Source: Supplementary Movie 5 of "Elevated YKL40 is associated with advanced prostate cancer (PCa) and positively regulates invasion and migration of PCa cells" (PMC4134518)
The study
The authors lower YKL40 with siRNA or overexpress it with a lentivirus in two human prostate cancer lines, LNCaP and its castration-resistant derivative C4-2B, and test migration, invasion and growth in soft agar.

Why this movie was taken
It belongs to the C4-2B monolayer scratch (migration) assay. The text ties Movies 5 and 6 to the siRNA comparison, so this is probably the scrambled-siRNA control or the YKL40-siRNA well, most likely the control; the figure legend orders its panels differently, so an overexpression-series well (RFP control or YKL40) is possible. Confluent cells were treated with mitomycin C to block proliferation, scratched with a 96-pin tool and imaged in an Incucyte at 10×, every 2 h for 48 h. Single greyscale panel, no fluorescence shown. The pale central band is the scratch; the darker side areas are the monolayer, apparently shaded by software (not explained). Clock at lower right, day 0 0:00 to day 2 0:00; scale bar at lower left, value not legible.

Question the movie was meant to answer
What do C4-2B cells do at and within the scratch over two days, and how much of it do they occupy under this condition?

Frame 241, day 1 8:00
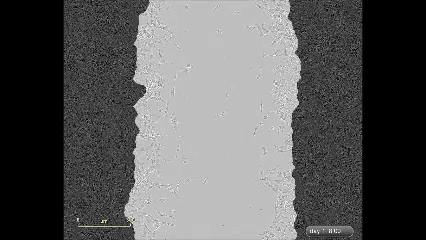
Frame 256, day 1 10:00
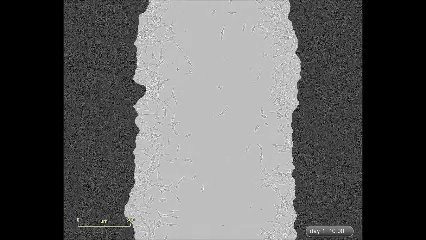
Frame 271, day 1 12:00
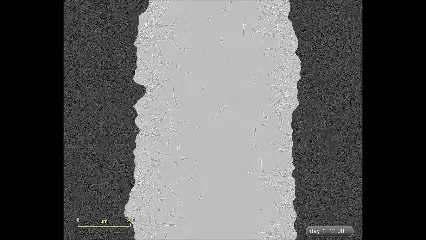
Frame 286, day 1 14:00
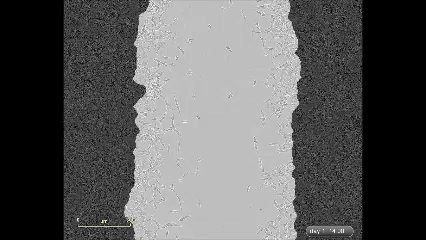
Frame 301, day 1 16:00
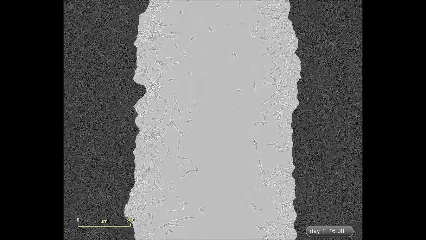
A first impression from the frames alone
The middle of the scratch stops filling, and seems to lose lone cells, while both fronts still thicken. Seen: several lone bodies lie around the midline between about day 1 6:00 and 14:00, and fewer appear there at the end. Texture measurement gives about 3% occupancy of the central third, no more at day 2 0:00 than at day 1 16:00, although total coverage keeps rising. Some matched cells turned back toward a margin. Inference: this could be random walking with sticky edges, so wanderers that touch a front are recaptured. It could also be attraction to factors concentrated near the fronts, aversion to low density, exit from the field, or detachment and death. Sticky edges alone would be the simplest explanation.

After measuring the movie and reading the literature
Lone cells briefly wander through the scratch middle
In this scratch assay only about four to nine lone cancer cells were in the middle of the gap at any late time; of seven followed from 34 h, two stayed, two reached the right side, one left the view and two could not be followed, so the small late dip is within chance and shows no pull back to the edges.

The first reader saw the middle of the scratch stop filling while both fronts thickened, and suggested that lone cells are caught or drawn back by the fronts. The stall is real; a true loss is not established; a pull is not detected; recapture cannot be tested with images every two hours.

The file holds 25 separate images. Outer-third coverage rises from 52% at 24 h to 68% at 48 h. Centre-third coverage rises from 1.9% to 7.5% at 40 h and ends at 5.5%; the centre ninth falls from about 7% to 2.9%. Resampling strips along the scratch gives changes whose intervals all include zero (centre third, 32-36 h to 44-48 h: -0.01 points, -3.8 to +3.9), while the same test finds Movie 6's clear rise.

The effect rests on at most nine objects. Of seven bodies in the middle at 34 h, two stayed, two went to the right third, one left through the top edge, and two were lost among bodies near the left front. None of the five resolved bodies was seen to round up and vanish. One of two bodies that touched at 44 h moved back to the middle, so contact is not always capture.

I then tested supply directly. Arrivals into the centre third fall from 4-7 in 36-40 h to 2 in 42-48 h, which chance alone could give (about 0.04-0.13). Departures rise as well, to 7, and this goes against a supply-only account, although broken links inflate it. Steps toward the nearest front average -0.85 +/- 0.75 px per 2 h, but shift from -1.97 to +0.47 after 36 h, not significantly. A weak bias would escape this test. Simulated walkers with constant supply usually keep filling the centre; a plateau is ordinary once supply falls.

No lasting loss appears in Movies 6 and 7, the two fair tests. Movie 7's count drops from 10 to 3 and returns to 8 within the same hours, so swings of this size happen where the centre keeps filling. Movies 1, 2 and 8 have few central cells or rise late.

The outline matches Fig. 6A, RFP control, with an almost clear middle at 48 h; Fig. 6C shows whole-wound flattening; the text does not discuss lone cells. Undirected motion into gaps is the standard model for such assays. I read this as ordinary small-number wandering in one well; its cause late on is untested.

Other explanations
Chance with constant supply (about 20%). For: all bootstrap intervals for the late change include zero; Movie 7's count makes an equal dip and recovers. Against: matched simulation gives no net rise only 0.07-0.16 of the time.
Sticky fronts recapturing wanderers (compatible with either of the above; not separately testable). For: 2 of 7 end among bodies near the left front and 2 of 7 beside the right front. Against: one of two bodies touching at 44 h moves back to the middle; steady supply with absorbing fronts still fills the centre in simulation. First contact with a front was not timed in any cell.
Attraction to fronts or aversion to low density (about 8%). For: the late step shift and more departures. Against: no outward drift overall. The test is weak: a planted 2 px drift moves the simulated mean from -1.16 to about -0.44, spread 0.6-0.9.
Field exit: 1 of 7 shown, at least 2 entries near the top; contributes, does not explain all.
Detachment or death (about 5%): 0 of 5 resolved bodies; 2 unresolved, no death marker, 2 h sampling.
Display artefact (about 5%): background is flattened and compressed, so flat cells may be missed; dip present at three thresholds.

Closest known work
PMC4506581 (opened in passages), the nearest: IncuCyte scratch assays of PC-3 prostate cancer cells fitted with undirected diffusion plus growth. Same: instrument, tissue of origin, gap entry treated as undirected. Differs: other cell line, proliferating, leading edge only. What is left as new is only the description of a few lone C4-2B cells passing through the centre without proliferation.
PMC4208362 (opened in passages): discrete random-walk model of scratch fronts; notes adhesion was not included. Same: random motility moves the front. Differs: no central occupancy or recapture.
PMC8745078 (title and opening only): persistent random walk of endothelial cells in wound healing. Same kind of motion; different cells.

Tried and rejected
Counting held frames as data: 25 time points, not 390. Threshold effect: dip survives thresholds 4, 6 and 9. Constant supply with sticky fronts: predicts a rising centre. My earlier reading that bodies 61 and 68 had rejoined the left front: withdrawn after unsmoothed zooms showed their identity is lost there. Clean departure counts: not possible, as links break when bodies elongate or touch. Physical units: bar label not legible, so pixels.

